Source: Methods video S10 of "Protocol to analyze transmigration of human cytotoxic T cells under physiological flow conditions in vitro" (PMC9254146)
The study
The authors flow primary human CD8+ cytotoxic T cells (CTL) over a monolayer of human umbilical vein endothelial cells (HUVEC) in a plastic microchannel and score CTL behaviour by eye from live image series. In the protocol, HUVEC are inflamed with TNFα, usually for 16-20 h.

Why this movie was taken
It is a reference example for scoring CTL morphology under flow. If it is S10, the endothelial cells were pretreated with an anti-ICAM-1 blocking antibody. Single panel, greyscale phase contrast, no fluorescent labels; shape and phase contrast are the scoring cues. The protocol flows buffer at about 0.7 dyne/cm² and records at 5-10 s intervals for 15-30 min; the exact timing of this movie is not given. A scale bar is drawn, but its length is not stated for this movie.

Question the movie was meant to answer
What shapes and contrast do individual CTL show over time on this endothelium, and how should each cell be scored?

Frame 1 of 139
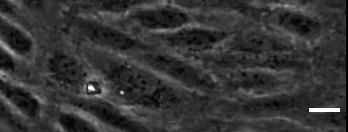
A human CD8+ T cell has arrested on a confluent endothelial sheet, and the question is whether it stays on top, crawls, or passes through. TNFα-inflamed HUVEC are known to display selectins, VCAM-1, ICAM-1 and chemokines. Selectins and VLA-4 binding to VCAM-1 help capture T cells from flow, chemokine signals activate integrins, and LFA-1 binding to ICAM-1 supports spreading and crawling toward sites of diapedesis. If ICAM-1 is blocked here, as the likely file match suggests, the CTL must rely more on VLA-4/VCAM-1 and on other LFA-1 ligands such as ICAM-2, so its spreading and crawling may be less stable.

The endothelial cells are elongated and closely packed, with no obvious gaps, so they present a continuous barrier. The CTL already has an irregular outline: a phase-bright, presumably thick body sits off-centre within a thin dark margin that reaches out on one side, suggesting that it has adhered and begun to spread or polarise. The bright body argues that much of the cell is still above the endothelium, since a transmigrated CTL flattens and turns phase-dark. The dark margin could be lamellipodium on the surface or a part already pushing beneath; one frame cannot decide. The much smaller bright sphere nearby is probably a particle or cell fragment, not a CTL to score.

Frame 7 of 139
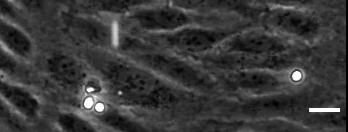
The first CTL remodels its edge but shows no clear step into the endothelium. Its thin, dark-grey margin, first drawn out to one side, becomes a smooth lobe on the side facing away from the newly arrived cells. The phase-bright body flattens in outline but does not lose bright area. A lamellipodium moving on top explains this best, because cytoplasm passing beneath the endothelium should come at the expense of the bright volume; early entry cannot be excluded. Score it as adherent and part-bright, transmigration undecided.

Meanwhile, fresh CTL are coming out of the flow. Straight streaks are cells moving fast during the exposure, and their direction shows that flow runs across the endothelial long axes. Three CTL are newly present, two beside the first cell and one far away. They are bright and round or slightly oval, so they sit on top and have not spread; whether they are firmly arrested or still rolling needs later frames. If ICAM-1 is blocked, VLA-4/VCAM-1 or selectins could still support this capture. The pairing near the first CTL may be local capture or chance.

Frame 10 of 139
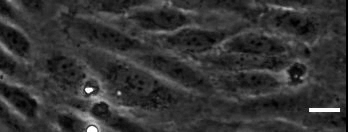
Two of the newly arrived CTL have changed from bright, round cells to broad, dark ones almost where they landed: the distant cell and one of the pair. The distant cell shrank and gained a grey flank first, and both then darkened between one recorded image and the next. The other bright cells did not darken, so a focus shift is unlikely. Fast actin-driven flattening, probably supported by activated integrins, would explain it. Speed alone does not exclude entry: in the protocol's own transcellular example a round CTL darkens within two recorded images around a shrinking bright spot, much as the distant cell looks now. Its scalloped edge and remaining bright specks suggest material still on top. Score both as spread, with transmigration unproven. If ICAM-1 is blocked, VLA-4/VCAM-1 or other LFA-1 ligands could suffice.

The pair's oval member apparently let go, was carried two to three diameters along the flow axis and was caught again, still bright and round, though a newly captured cell could also explain this; its direction tells which way is downstream.

The first CTL keeps its bright body and its dark lobe has not grown, so nothing supports entry there.

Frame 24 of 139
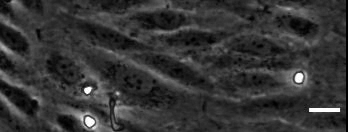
Spreading on this endothelium is reversible. The distant CTL, broad and dark before, pulls its scalloped margin in, turns grey inside and within several frames is compact, bright and round at almost the same place. A thin, dark cell thickening again on the surface explains this best; a brief partial entry that was withdrawn is less likely but cannot be excluded. Darkness alone is therefore not evidence of transmigration. Actomyosin contraction and loss of integrin contacts probably drive the retraction, consistent with limited LFA-1 support if ICAM-1 is blocked.

The pair's dark CTL instead draws out into a narrow, sharply outlined strip along the flow axis, with a foot at one end. It is probably polarised on top, stretched between adhesive ends; score it as elongated and not transmigrated.

The oval CTL becomes elongated, then compact, while shifting about one diameter back against the direction in which it had been carried. It is therefore adherent and has probably crawled upstream, which flow cannot drive. The first CTL stays part-bright, with no progress toward diapedesis.

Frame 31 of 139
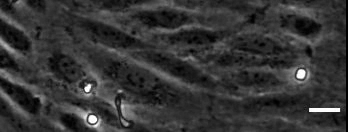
The elongated CTL is now probably crawling on the endothelium, across the flow rather than along it. Its whole strip shifts sideways relative to the endothelial cells, while its foot broadens from a thin hook into a wedge with a grey centre. Actin-driven protrusion and cytoplasm moving into the foot would explain this, although passive swinging in the flow cannot be excluded. Its sharp outline gives no sign of diapedesis, so score it as elongated and on top.

The oval CTL gradually loses its pear shape and becomes round and bright. It probably withdrew its protrusions but kept enough adhesion to stay; its small shift is similar to the field's drift, so there is no clear crawling now. The distant CTL also stays compact, so its spreading has not resumed.

The first CTL's bright body narrows slightly as its dark, mottled margin widens around one side. This fits modest spreading or early entry beneath the endothelium, but the persistent bright body leaves transmigration unproven.

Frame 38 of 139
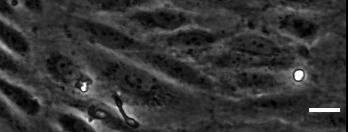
The oval CTL, round and bright for a while, resumes spreading and becomes motile. A dark lobe first pushes out toward the elongated CTL while a bright remnant stays behind. In the next recorded image the remnant is gone and a grey, sharply rimmed body lies about one diameter away, with a dark lobe behind it. Actin-driven protrusion followed by flow of the cell body into it would explain this order, so enough adhesion persisted during rounding to spread again. Diapedesis could also shift volume into a dark lobe, but the grey body and crisp rim favour spreading on top; score it as spread, transmigration unproven.

The elongated CTL's foot keeps advancing sideways while its far end now stays nearly fixed against the endothelium, tilting the strip. The far end has probably become an adhesive anchor after its earlier shift, with the foot leading or swinging in flow.

The first CTL keeps its bright, now notched body and mottled margin; the distant CTL remains round. Neither has progressed.

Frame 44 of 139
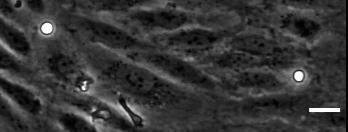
The elongated CTL now shows a likely crawling cycle on top of the endothelium. Its foot advances first while the far end holds, stretching the strip; then the far end comes forward too and the strip shortens. Actin-driven protrusion at the foot, followed by actomyosin contraction and detachment of the rear, would produce this order. The net step runs mostly across the flow, making passive swinging less likely, and the anchor I described was only temporary. Score it as elongated and crawling.

The oval CTL keeps remodelling near one spot: its dark lobe extends and changes direction, then the cell becomes angular, with thin dark projections around a grey body. Its crisp, changing outline favours surface probing over diapedesis.

A new CTL appears between frames, bright, perfectly round and unsmeared, so it is slow or stopped on the endothelium and has not spread; firm arrest needs later frames. The first CTL stays part-bright and the distant one round, so neither shows progress toward transmigration.

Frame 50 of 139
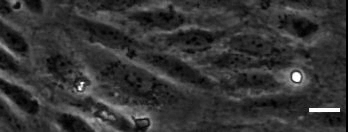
The newest CTL never arrests. It is caught in only two successive recorded images, perfectly round and bright in both, about three diameters apart along the flow axis, and is gone by the next one. It was probably rolling or briefly tethered, perhaps through selectins or short-lived VLA-4/VCAM-1 bonds, then released before spreading; no pause is seen. Score it as transient contact, not arrested.

The elongated CTL completes the rear retraction begun earlier. Its foot widens first, then its far end thins and is drawn in over a few frames, leaving a compact, boxy cell at the foot. Actomyosin contraction and rear detachment best explain this. The net step toward the foot supports crawling, and the grey, sharply rimmed body argues that it is still on top.

The oval CTL lengthens along the neighbouring endothelial edge, becoming mottled with a less crisp outline. This could be thinner spreading or early entry beneath the sheet; remaining bright patches leave transmigration unproven. The first CTL stays part-bright and the distant one round, neither progressing.

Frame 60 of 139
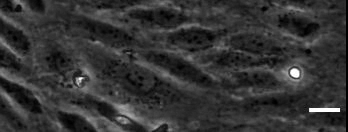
The oval CTL is now crawling along the long axis of the endothelial cell beneath it. It moves more than one diameter as its mottled body draws into a smooth spindle with a grey-bright centre and thin dark rim. Actin-driven protrusion and rear contraction probably drive this. The dark area uncovered behind it lines up with the endothelial body, so it need not be CTL cytoplasm. The retained refractile centre weakens my suggestion of early entry beneath the sheet: score it as elongated and crawling, transmigration unproven.

The boxy CTL briefly turns dark and spiky, regains a grey centre, then moves to the field edge, where only part of it remains in view. Darkening that reverses fits surface spreading better than diapedesis.

The first CTL shifts about half a diameter relative to a nearby endothelial nucleus, and its bright core loses more than half its area and becomes mottled, while the distant CTL stays equally bright, so focus is not the cause. The first cell is thinning: flattening on top or a start of entry are both possible. If ICAM-1 is blocked, the remaining adhesion still permits crawling.

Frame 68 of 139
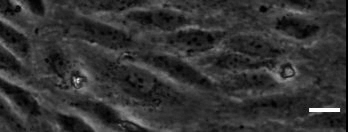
The distant CTL, compact since its earlier retraction, is polarising and spreading again. It first dims slightly, then a dark crescent grows on the side facing the first CTL. Its bright centre shrinks to grey, and the round outline becomes angular as the cell shifts about half a diameter toward that crescent. Actin-driven protrusion followed by forward flow of the body would explain this order, so adhesion survived rounding. The sharp rim and earlier reversal favour flattening on top over diapedesis: score it as spreading, transmigration unproven.

The spindle CTL loses its bright centre, becomes lobed, then advances along the endothelial long axis until the view cuts part of it off. It is probably thinner and still crawling on top, as its outline stays crisp. The boxy CTL leaves view at the field edge, so its fate cannot be scored.

The first CTL goes on thinning: its once solid bright core is reduced to a few flecks in grey, mottled cytoplasm, though a dark margin and sharp outline remain. This is its closest approach so far to a darkened cell, but flattening on top would look the same; score it as adherent, mostly grey, transmigration unproven.

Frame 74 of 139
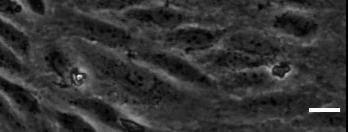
The distant CTL completes its second flattening and creeps over the endothelium. Its grey centre is lost within a couple of frames as the whole cell becomes broad, dark and angular. It then regains a grey, mottled centre while its corners become blunt lobes, and it draws out toward the first CTL, having shifted about half a diameter past the endothelial nuclei. Actin-driven protrusion at changing points on the edge, with the cell body following, probably drives this. The quick return of grey and the crisp, haloed rim support spreading on top. It now lies close to a bright endothelial border, so it may be probing a junction, but nothing shows it entering. Score it as spread and slowly motile, transmigration unproven.

The first CTL's thinning stops short of full darkening: a few bright flecks persist in its grey body inside the dark, hooked margin, so part of it probably still stands above the sheet. The spindle CTL is the sharply outlined wedge still at the field edge, with no clear further advance.

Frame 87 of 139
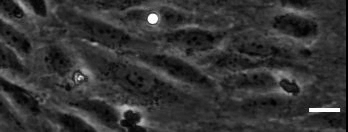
The distant CTL keeps crawling over the endothelium, but turns away from the first CTL, so its earlier heading did not persist. Its grey centre darkens and its lobes keep changing; it then narrows to an oval and moves about one diameter past stationary endothelial nuclei. Actin protrusion on a new side, followed by rear contraction, probably steers it. A briefly returning grey centre and haloed rim favour thin spreading on top: score it as spread and crawling, transmigration unproven.

A second CTL joins the wedge-shaped cell at the downstream field edge. A bright body moves into view beside the wedge, whose tip stays separately visible, then turns grey and becomes dark and lobed within a couple of frames. It enters from the downstream side, so it is probably crawling; fast darkening alone does not prove diapedesis.

A new CTL is bright, round and unspread; firm arrest needs later frames. A small dark spot in the sheet, never seen bright, may be an endothelial vacuole or hidden cell part; leave it unscored. The first CTL stays mottled grey with a few bright flecks, neither darkening fully nor brightening, so transmigration remains unproven.

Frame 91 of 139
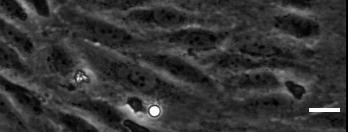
The new round CTL is probably rolling, not arrested. It stays bright, round and unsmeared while travelling about eight diameters along the flow axis over two recorded intervals, far slower than the streaking cells. Short-lived selectin or VLA-4/VCAM-1 bonds could slow it like this without triggering spreading. Score it as rolling or transient contact for now; it has just come beside a dark CTL, but nothing shows that it has been caught there.

That dark cell, the second CTL, has separated from the wedge and crawled more than one diameter against the rolling cell's direction, so upstream. Flow cannot push a cell that way, so active motility is likely. In CD4 T cells on TNFα-treated HUVEC, blocking LFA-1 abolished movement against flow [PMC6527389]. If ICAM-1 is blocked here, this step therefore hints that some LFA-1 binding remains, to residual ICAM-1 or another ligand, though one short run is weak evidence. Its haloed edge suggests that it is on top.

The distant CTL broadens at its leading end and creeps farther from the first CTL, which stays mottled and partly bright. Transmigration remains unproven in both.

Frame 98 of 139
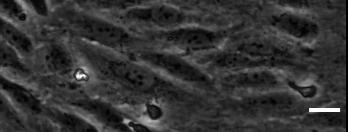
The second CTL turns and completes a crawling step on the endothelium. It first stretches and bends; its body then gathers at the downstream end while a thin neck links it to a dark knob behind, and the knob is drawn in, leaving a compact cell about one and a half diameters away. Forward protrusion followed by actomyosin retraction of the uropod explains this order. The step runs mostly across the flow and slightly downstream, so the upstream crawling I suggested did not persist. Its crisp rim places it probably on top; score it as crawling.

The rolling CTL is gone within one frame, so this was transient contact, not arrest.

The distant CTL becomes tadpole-shaped: its body advances away from the first CTL and regains a grey, haloed centre, while a thin tail lags, probably still adhesive. Score it as polarised and crawling on top.

The first CTL's mottled body becomes more compact and brighter, suggesting thickening above the sheet, which argues against ongoing diapedesis.

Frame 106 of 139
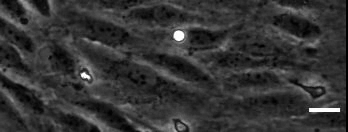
Two more CTL make contact with the endothelium without visibly adhering. One stays round, bright and unsmeared while covering about four diameters downstream between successive recorded images, then leaves that site; a bright sliver at the downstream field edge in the very next image is probably the same cell moving on. Brief selectin or VLA-4/VCAM-1 bonds could slow it like this. The round cell now present lies back upstream, so it is most likely a new arrival; leave it unscored until it stays or goes.

The second CTL crawls about two diameters across and down the flow, first dark and compact, then grey-centred with a pointed projection trailing upstream, probably a uropod. The returning grey and crisp rim place it on top; score it as crawling. The wedge CTL leaves view.

The distant CTL's tail tip stays anchored while its body advances and its centre turns grey, so front protrusion outpaces rear release. The first CTL's bright body, compact and solid again, elongates and persists, giving no sign of diapedesis.

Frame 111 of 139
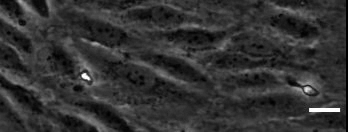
The distant CTL's crawl stalls: its tail keeps hold while its front pulls back slightly. Allowing for field drift, the tail tip stays put, the connection narrows to a thin neck, and the body's leading end retreats a fraction of a cell length as its centre turns brighter. Actomyosin contraction against an unreleased, adhesive uropod, with weak front adhesion, probably explains this. The tail end has become a soft-edged dark knob. Because a cell constricted between bright and dark parts could also be starting diapedesis, the knob deserves watching, but it has not clearly grown at the body's expense. Score it as polarised, on top, transmigration unproven.

The round CTL left unscored is most likely the one that travels about seven diameters downstream in two frames, still unspread, before disappearing: transient contact, not arrest. It passes beside the second CTL, which crawls out of view, so its later fate cannot be scored. The first CTL keeps its bright body, with no progress toward transmigration.

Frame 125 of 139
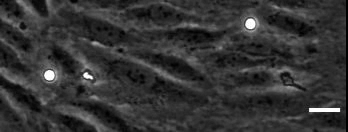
The distant CTL reverses its polarity and crawls back toward the first CTL. Its body fills the dark knob within a few frames, while the former body site narrows to a thin tail. The new head then broadens and becomes angular. Renewed actin protrusion at the knob, with contraction driving the body into it, probably explains this; the knob I called an adhesive uropod became the new front. A part already beneath the endothelium could also receive the body, but the grey centre, crisp rim and halo that followed favour crawling on top. The head has since darkened, which is consistent with thinning: score it as polarised and crawling, transmigration unproven.

Two new CTL are bright, round and unspread. One, probably the cell at the field edge two frames earlier, has travelled about six diameters along the flow axis and now lies near the first CTL, so it is likely rolling. The other needs later frames. The first CTL's bright core becomes more notched but persists, with no sign of completed transmigration.

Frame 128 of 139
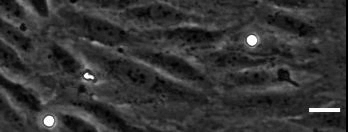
The distant CTL finishes its reversal by bringing the rear along. Its head creeps about half its own width toward the first CTL, while the tail tip slides the same way by somewhat more, so the cell shortens. Actin protrusion at the front, followed by contraction and release of rear adhesions, probably drives this. The step is partly upstream, against the direction in which the round cells travel, so flow alone cannot explain it. The head loses its grey centre and becomes uniformly dark. Similar darkening reversed before, and the outline is still crisp: score it as polarised and crawling, transmigration unproven.

Both round CTL are rolling or only briefly tethered. The one near the first CTL passes it and covers about four diameters downstream. The other creeps about half a diameter, then moves a full diameter in one frame, as expected when short-lived selectin or VLA-4/VCAM-1 bonds break and re-form. Neither spreads. The first CTL stays part-bright, without progress toward transmigration.

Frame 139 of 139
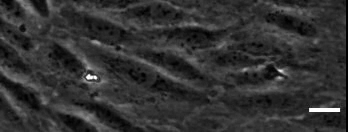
The distant CTL keeps crawling partly upstream on the endothelium and flattens as it goes, perhaps starting to enter. Its dark head advances about one width toward the first CTL and becomes a broad wedge, while the tail is drawn along and shortens, consistent with actin-driven protrusion and rear contraction. The head reaches its darkest state yet and, unlike in earlier flattenings, does not turn grey again through the last seven recorded images. Its front loses its crisp rim and blends into the endothelial cell body, while bright patches stay on both sides of the tail. In the protocol's example of a CTL that darkens and slips past an endothelial border, a rimless dark body likewise grew beside a bright remnant, so the front may be entering with the rear in a tight passage. A thin lamellipodium with phase halos around a thicker rear would look similar; score it as polarised and crawling, possible transit, unproven at the end.

Both round CTL travel on downstream and leave unspread, one passing within a few diameters of the distant CTL, confirming transient contact. The first CTL's bright core persists, now more lobed within a clearer dark margin: adherent and part-bright, without completed diapedesis.

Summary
Human CD8+ CTL are captured from flow by a confluent endothelium that TNFα treatment probably made adhesive. Some then spread and crawl, while others let go. Timing is not stated; most images are repeated in the file, and its 139 frames hold 81 different images, so 5-10 s intervals would make the movie about 7-13 min.

By frame 7, three bright, round CTL have joined the first one; by frame 10, two have flattened and darkened. The distant CTL rounds up again by frame 24, respreads at frames 68-74, crawls, and reverses polarity between frames 111 and 125. It ends as a dark wedge with bright patches at frame 139. The elongated CTL advances its foot and retracts its rear (frames 38-50), and the oval CTL becomes a crawling spindle (frame 60). A second CTL enters from the downstream edge and crawls (frames 80-111). Most other late arrivals (frames 44-50, 87-98, 101-111, 123-139) stay round and pass downstream. The first CTL's bright core fades to flecks between frames 50 and 70 and becomes solid again between 91 and 99.

Selectin, VLA-4/VCAM-1 and integrin-actin mechanisms are known from other work; none is visualised here.

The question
The movie answers this partly. It clearly separates round, bright, transient cells (frames 44-50, 106-111, 125-139) from adherent CTL that become dark, elongated, angular or tadpole-shaped and crawl (frames 38, 60, 68, 106, 125-128). Repeated returns from dark to grey or bright (frames 10-24, 74, 98) show that darkness alone should not be scored as transmigration. Fast darkening does not rule it out either, as the protocol's transcellular example darkens as quickly; what distinguishes that cell is that it stays dark. The first CTL is best scored as adherent and part-bright, transmigration unproven; the distant CTL as crawling, with possible transit at frame 139. I saw no completed diapedesis. Several CTL left view, and this movie has no matched untreated control, so it cannot show what ICAM-1 blockade does.

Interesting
1. Flattening is reversible: the distant CTL spreads, rounds up and respreads without detaching (frames 10-74). Adhesion may persist while spreading signals fluctuate, perhaps because LFA-1 support is limited. The reversal is well supported; the cause is a guess. Compare control and anti-ICAM-1 endothelium, with VLA-4 blockade and a calcium reporter.

2. A trailing knob becomes the new front (frames 111-128), followed by movement partly upstream; the oval and second CTL also make short upstream moves (frames 10-24, 80-91). On HUVEC, blocking LFA-1 abolished upstream movement of CD4 T cells [PMC6527389], and on mouse brain endothelium ICAM-1 and ICAM-2 were needed for T cell polarisation and crawling [PMC3560242]. If ICAM-1 is blocked here, some LFA-1 binding probably remains. I am confident of the reversal, less so of upstream guidance. Image F-actin and a uropod marker, add LFA-1 blockade, and reverse the flow.

3. The first CTL nearly loses its bright core and then regains it. It may have flattened and thickened on top, entered partly and withdrawn, or be damaged. I cannot choose between these. Confocal z-stacks with labelled CTL membrane and VE-cadherin, plus a viability dye, would distinguish them.

